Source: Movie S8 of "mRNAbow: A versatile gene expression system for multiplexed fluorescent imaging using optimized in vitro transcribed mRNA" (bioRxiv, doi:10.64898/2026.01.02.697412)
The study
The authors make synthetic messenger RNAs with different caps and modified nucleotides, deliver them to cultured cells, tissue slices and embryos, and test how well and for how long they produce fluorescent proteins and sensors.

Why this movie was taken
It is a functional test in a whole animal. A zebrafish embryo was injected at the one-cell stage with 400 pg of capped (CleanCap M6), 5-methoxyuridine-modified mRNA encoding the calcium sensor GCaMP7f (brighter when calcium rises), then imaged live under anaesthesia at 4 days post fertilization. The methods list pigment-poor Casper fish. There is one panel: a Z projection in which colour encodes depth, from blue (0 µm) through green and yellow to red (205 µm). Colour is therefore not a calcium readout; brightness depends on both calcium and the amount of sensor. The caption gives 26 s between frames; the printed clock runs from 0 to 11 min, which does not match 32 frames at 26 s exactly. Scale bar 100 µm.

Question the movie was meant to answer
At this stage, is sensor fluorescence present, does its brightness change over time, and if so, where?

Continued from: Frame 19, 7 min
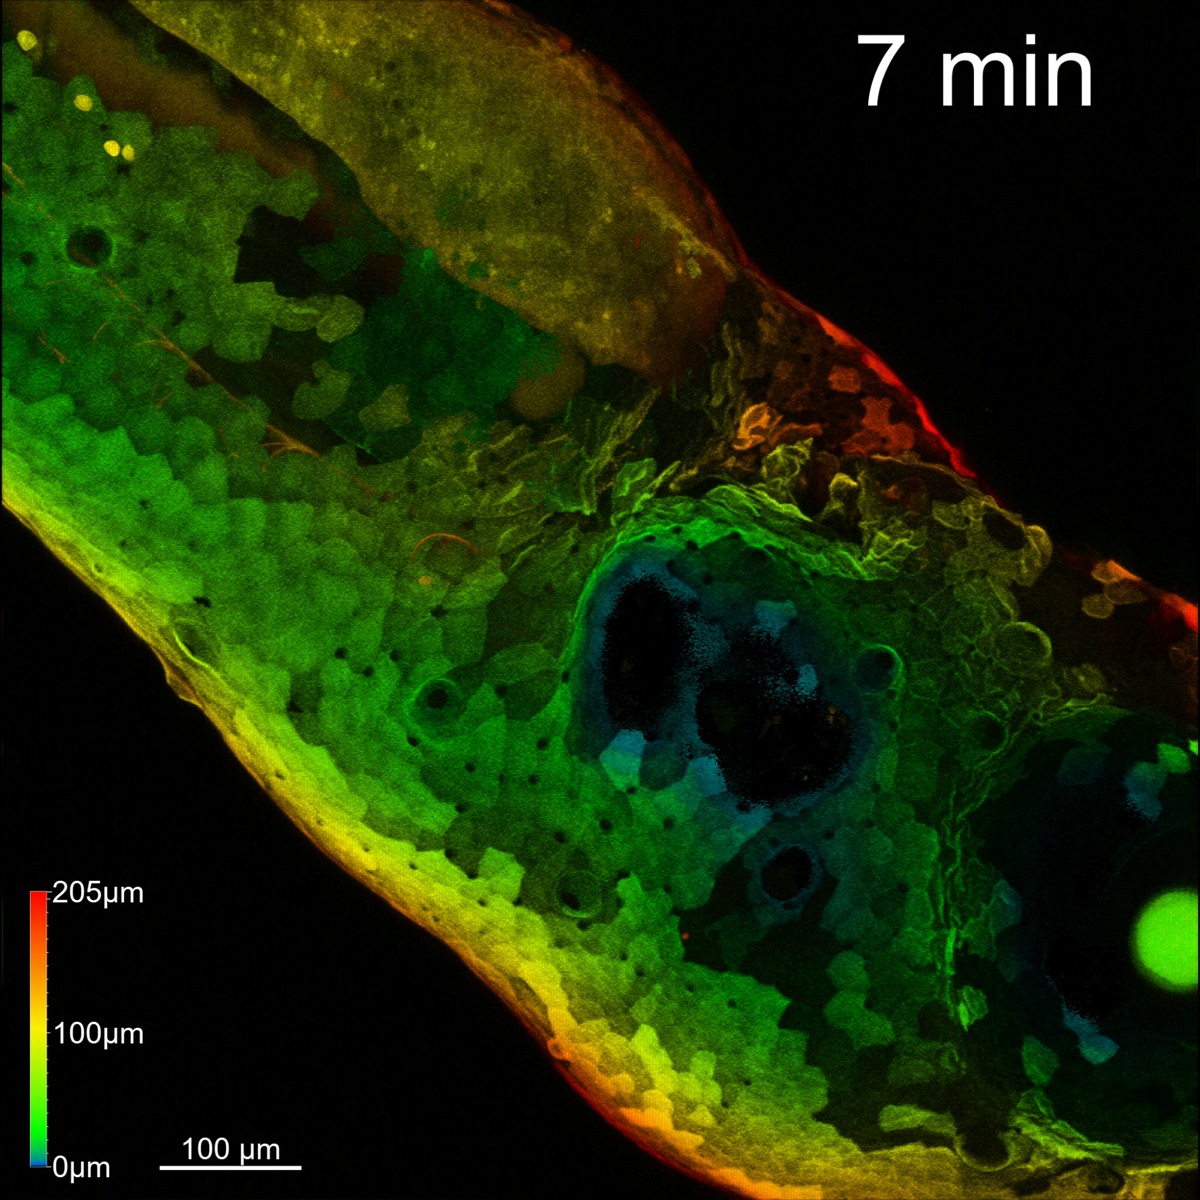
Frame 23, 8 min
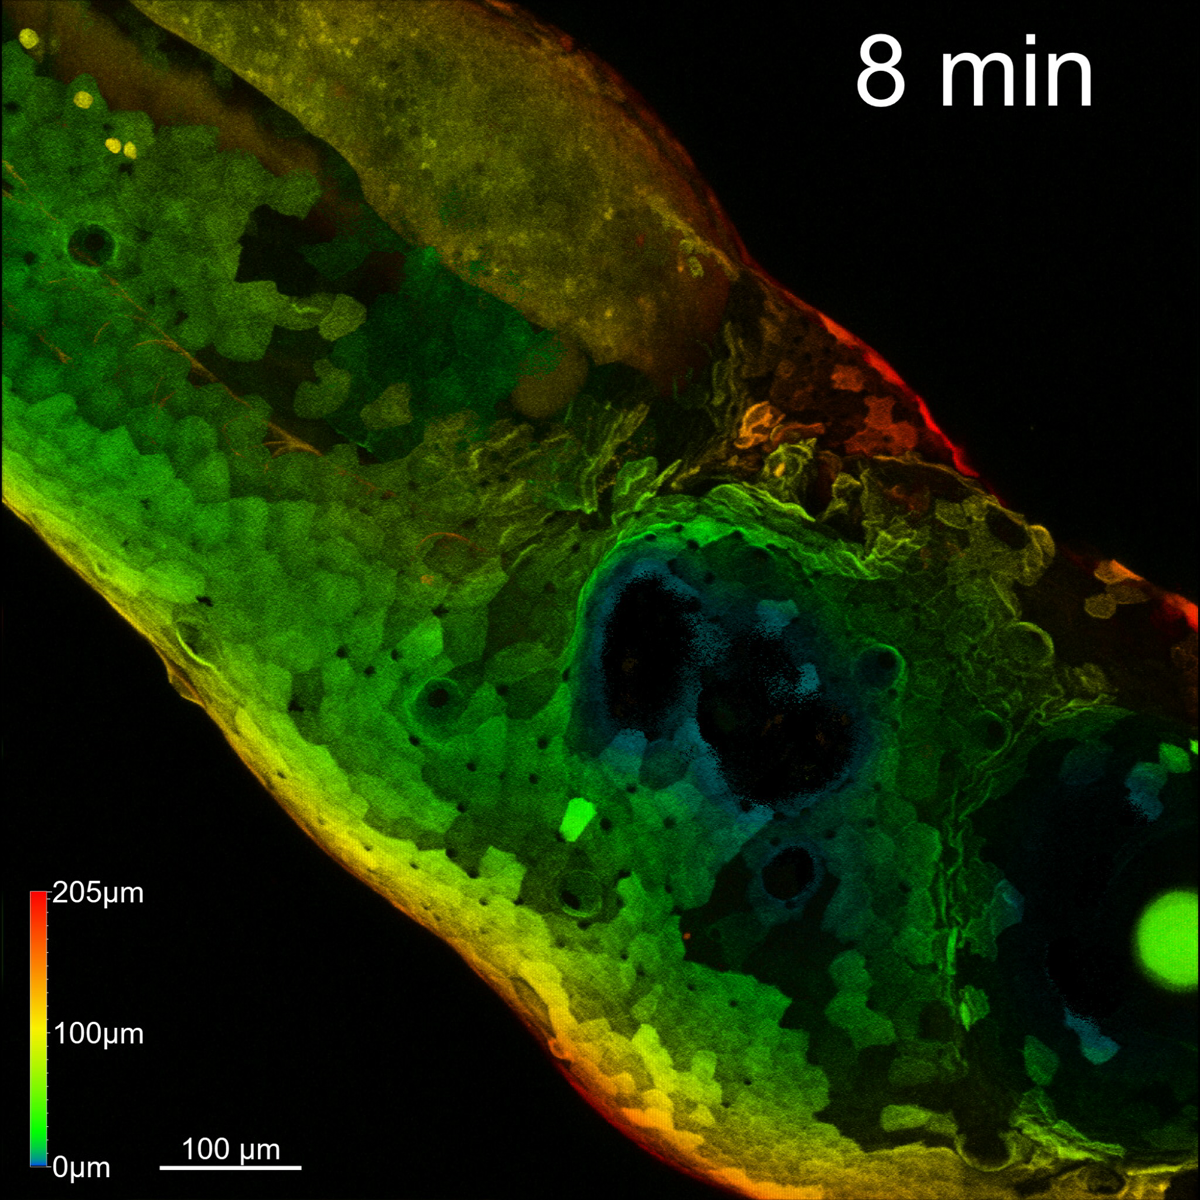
Two more skin cells raise their calcium while an earlier one slowly clears it. The cell at the ear's dorsal, tailward margin fades step by step, losing roughly a third of its remaining excess each time, and only now nears its neighbours. That steady, proportional fall is what pumps working on a declining calcium load would give. A flank cell beside the ring-like organ behind the ear brightens weakly for a step or two, then jumps and stays raised. In the same step as that jump, a small cell dorsal to the ear lights up and is brighter still by now.

Both cells take more than one sample to reach their full level, so not every rise finishes within one step. Calcium release or entry probably outpaces the pumps for longer here, although a sample taken partway through a faster rise would look similar. The two cells lie roughly 165 µm apart with no visible signal crossing the skin between them. Their shared timing could reflect a common trigger, but with events this frequent coincidence is as likely, and nothing suggests a travelling wave.

The thin curved structure beneath the flank skin partly fades, which fits slow tissue movement but does not rule out a signal change.

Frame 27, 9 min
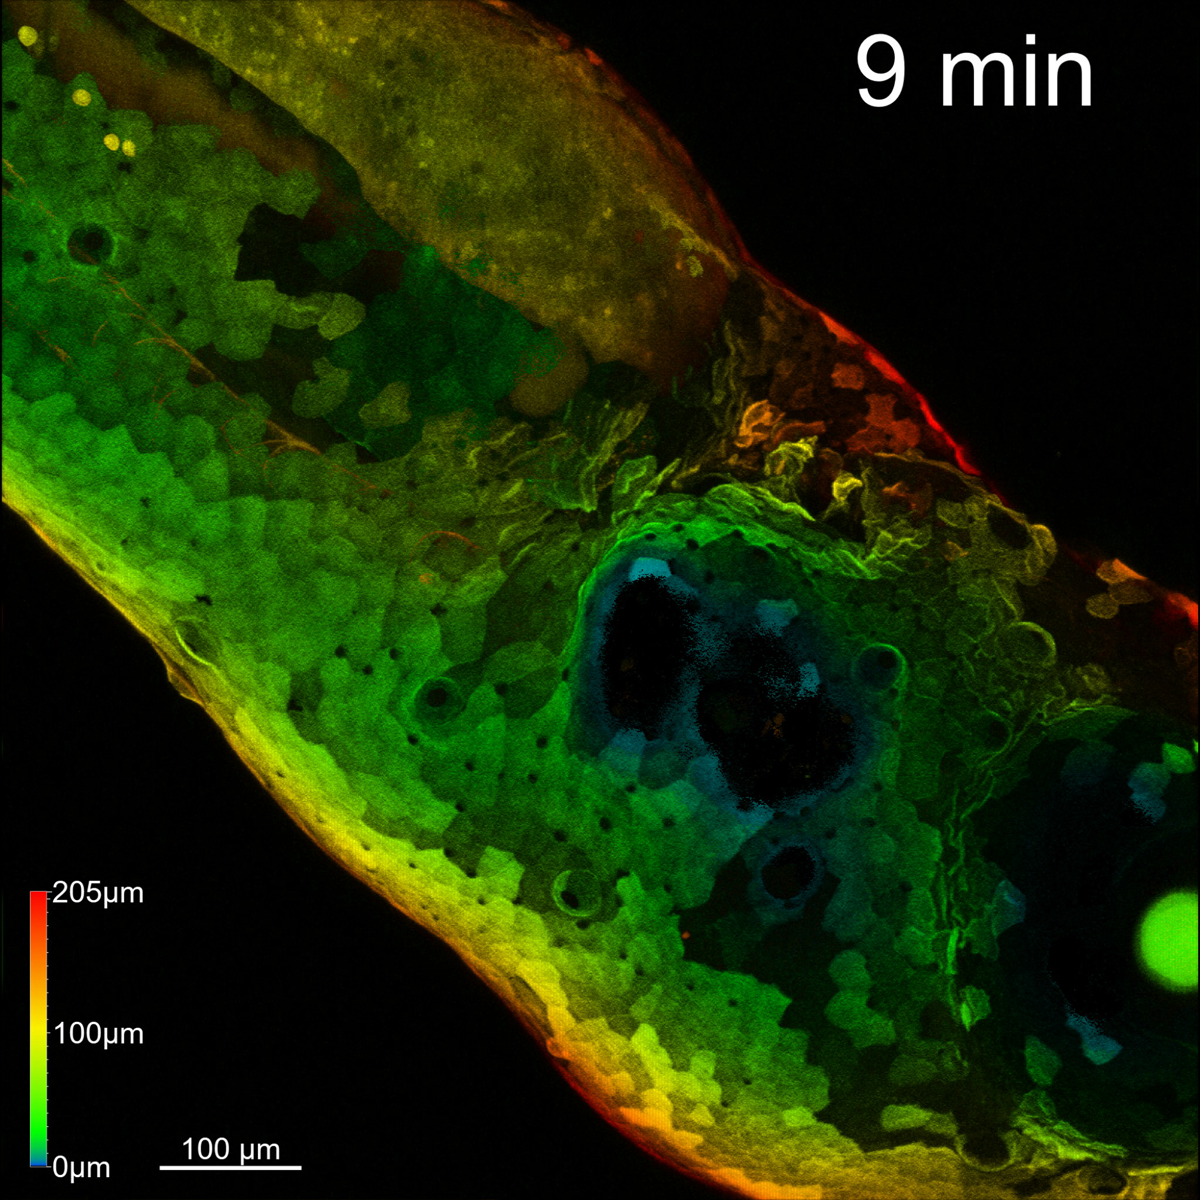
Calcium signalling passes to new skin cells again, and one earlier cell holds its rise unusually long. The flank cell beside the ring-like organ stays high for about five samples, close to two minutes, and only now drops to less than half its rise. Continued release or entry must balance pumping there. The small cell dorsal to the ear clears much faster, losing about half of its excess in one step, most by the next, and then blending in.

The cell at the ear's ventral, tailward rim switches on within one step, stays bright for another and is only slightly dimmer by now. Its outline and peak brightness match the cell that fired twice before, so this is its third rise. In the same step as that onset, a cell far dorsal on the head brightens and then fades over the next two.

In the latest frame, an arc on the rim of the ring-like organ dorsal to the ear brightens while its centre stays dark. If this is a neuromast, the signal probably comes from surrounding skin or support cells rather than the central hair cells. A cell on the dorsal head toward the eye is also raised. In the folds ventral to the ear, the small cell seen at about 4 min fires again, with another close beside it. Several sites are therefore active at once, but the skin between them stays steady, so there is still no sign of a wave.

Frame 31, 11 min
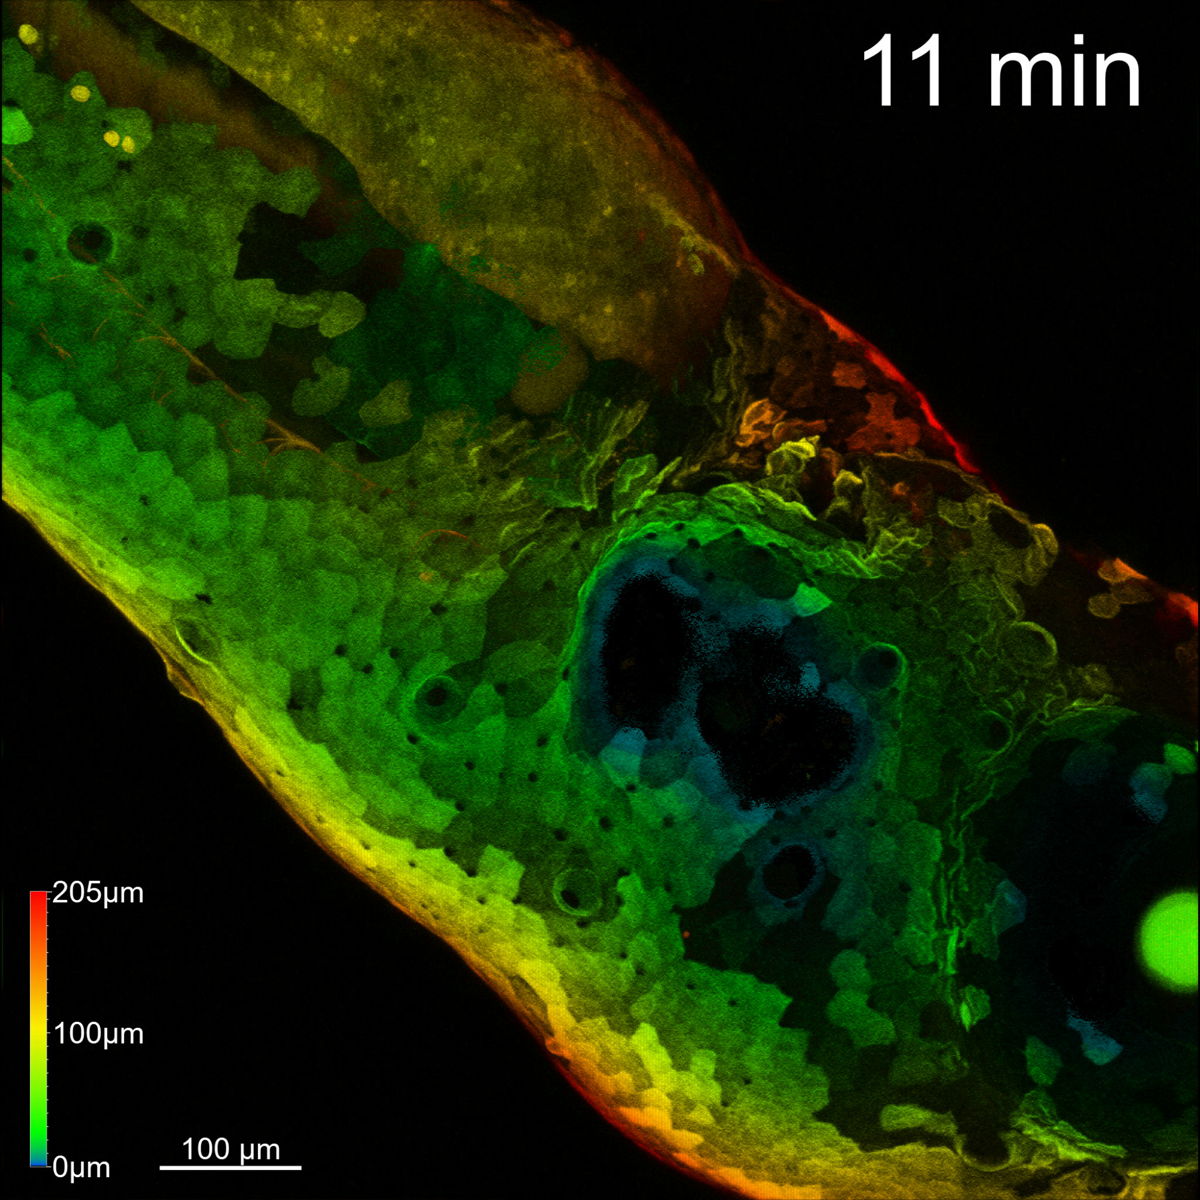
Skin cells around the ear keep taking turns at raising calcium, now clustering at its eye-facing side. The cell at the ventral, tailward rim clears its third rise over two to three steps. As it fades, the cell at the dorsal, tailward margin switches on, stays raised for another step, then declines with about 40% of its excess left. Its outline matches the margin cell that fired over three minutes earlier, so it too repeats.

On the ventral, eye-facing side one cell over the ear brightens slowly and fades again. As it climbs, a cell beside the nearest ring-like organ comes on and stays modestly raised. One step later a triangular cell at the margin lights strongly and is still bright now. These three lie within about 100 µm and start within three samples, so a shared trigger or short-range signalling is plausible here, though no front is seen crossing between them. A dorsal head cell switches on together with the triangular one. A flank cell at the tailward limit of view, near the yolk, creeps up over three samples and jumps only now; its distance and different timing make a link unlikely.

A lobed cell over the yolk also flashes for about one sample. In the folds ventral to the ear, one small cell dims and its neighbour then fires again. The rim of the ring-like organ dorsal to the ear loses part of its rise but then holds well above rest.

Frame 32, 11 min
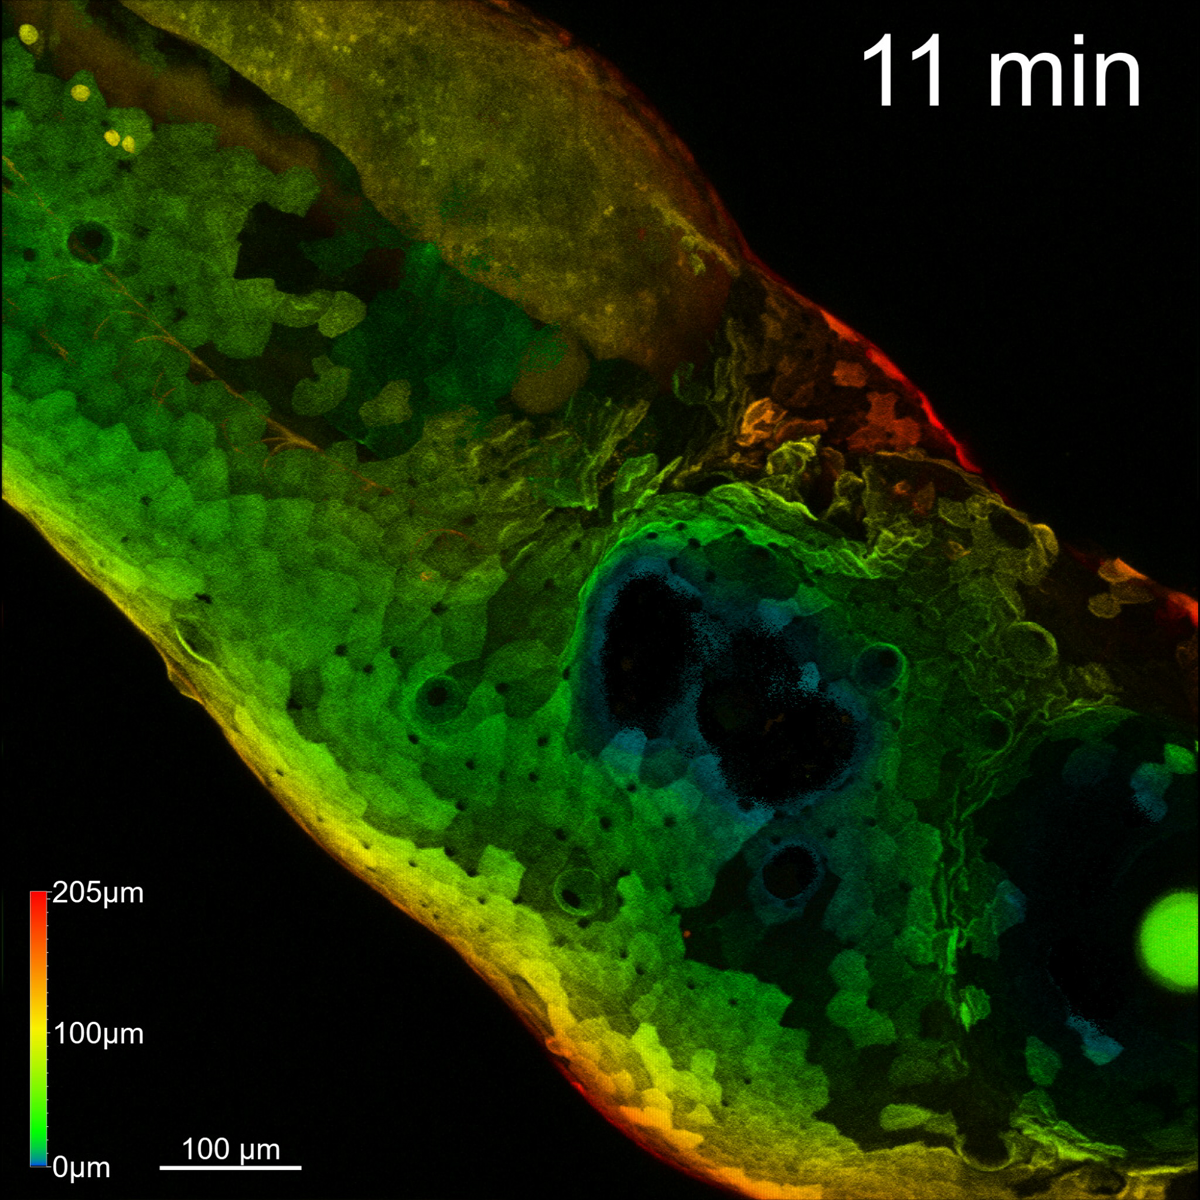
Several skin cells that had raised calcium clear it in the same sampling step. The triangular cell at the ear's ventral, eye-facing margin loses about 60% of its excess GCaMP7f signal and the flank cell at the tailward limit of view about 70%; both remain brighter than at rest. The dorsal head cell loses most of its rise as well. They did not rise alike: the triangular and dorsal head cells had been high for two samples, the flank cell at its peak for only one. The shared fall therefore probably reflects ordinary pumping in each cell, and the quiet skin between them gives no evidence of a shared signal. In the folds ventral to the ear, the small cell that had fired again also fades, and the organ rim dorsal to the ear dims a little further.

By the end, sensor fluorescence persists across the skin but has drifted down by roughly 10% since the start, mostly in the first half, as slow bleaching or a slight focus change would produce. That loss is far too slow and too widespread to explain single cells that double in brightness and dim again within a minute or two. The movie therefore shows working sensor at 4 days, reporting brief, scattered, mostly single-cell calcium rises, often around the ear, with some cells firing two or three times. It does not identify their trigger, calcium source or function.

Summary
Translation of the injected mRNA left GCaMP7f in the skin of this 4-day zebrafish, probably protein made early and inherited through divisions. Most epidermal cells hold calcium low and steady. Individual cells raise it, often within one sampling step (22–26 s) but sometimes over several, then return toward rest over one to several steps, probably as pumps clear the cytosol. At 0 min, one cell behind the ear and one at its margin are already high; the first has recovered by about 1 min and the second by 2 min. Rises follow at the eye's rim, then at the ear's ventral, tailward margin (3 min), on the flank (3–5 min), and at the ear's dorsal, tailward margin (6–7 min). A cell dorsal to the ear follows at 8 min, while a flank cell beside a ring-like organ stays high for nearly two minutes. The same ventral, tailward cell fires again at 5 and 9 min, and the dorsal, tailward one at 10 min. Near 10–11 min, three cells at the ear's eye-facing side rise within about 100 µm of each other. The signal usually fills one cell and stops at its borders, and no wave crosses the skin. This suggests local triggers, which remain unknown.

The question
Yes: sensor fluorescence is present at 4 days, and its brightness changes, mostly in scattered single skin cells around the ear, on the flank and dorsal head, on the rims of ring-like organs and in the folds ventral to the ear. The frame at 0 min shows two bright cells that are dim by 3 min. The 3 and 9 min frames show one ear-margin cell high and the 7 min frame another; by 11 min the first is at rest and the second is close to it. The tissue as a whole fades by only about 10% over the movie, so bleaching cannot explain single cells that brighten and dim within a minute or two. The movie answers presence, change and place clearly for the skin. It answers only partly for the whole animal, because deeper tissues are poorly resolved, and the sampling misses brief transients.

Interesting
1. Cells at the ear's margin signal often: one ventral, tailward cell fires at 3, 5 and 9 min to the same peak, and a dorsal, tailward cell fires at 6–7 and 10 min. Skin stretched over the ear may open mechanosensitive channels. The repeats are secure, since the outlines match; the cause is speculative, and uneven visibility could bias the count. In mouse skin, some basal keratinocytes also spike several times in 10 min (PMC5919969), so stretch over an ear is not required. Longer, faster imaging while blocking Piezo channels or changing osmolarity would test it.

2. Near the yolk, a dark patch with cell-shaped edges persists throughout, with isolated brighter cells inside. Sensor-rich periderm may have been lost, exposing sensor-poor cells, or sensor may have been inherited unevenly. Part of the dim sheet lies nearer the objective than the bright cells around it and overlaps the yolk's edge, so it may instead be the pectoral fin. The mosaic is clear, its origin uncertain. Co-injecting a calcium-insensitive mRNA reporter with a membrane label and following the fish from day 1 would distinguish these.

3. The lens stays bright and steady, within about 2%, while the skin around it fades. Lens fibres turn over protein slowly, so they may retain early-made sensor, but autofluorescence is equally plausible. Uninjected siblings, and fish given a photoconvertible protein by mRNA, would separate these.

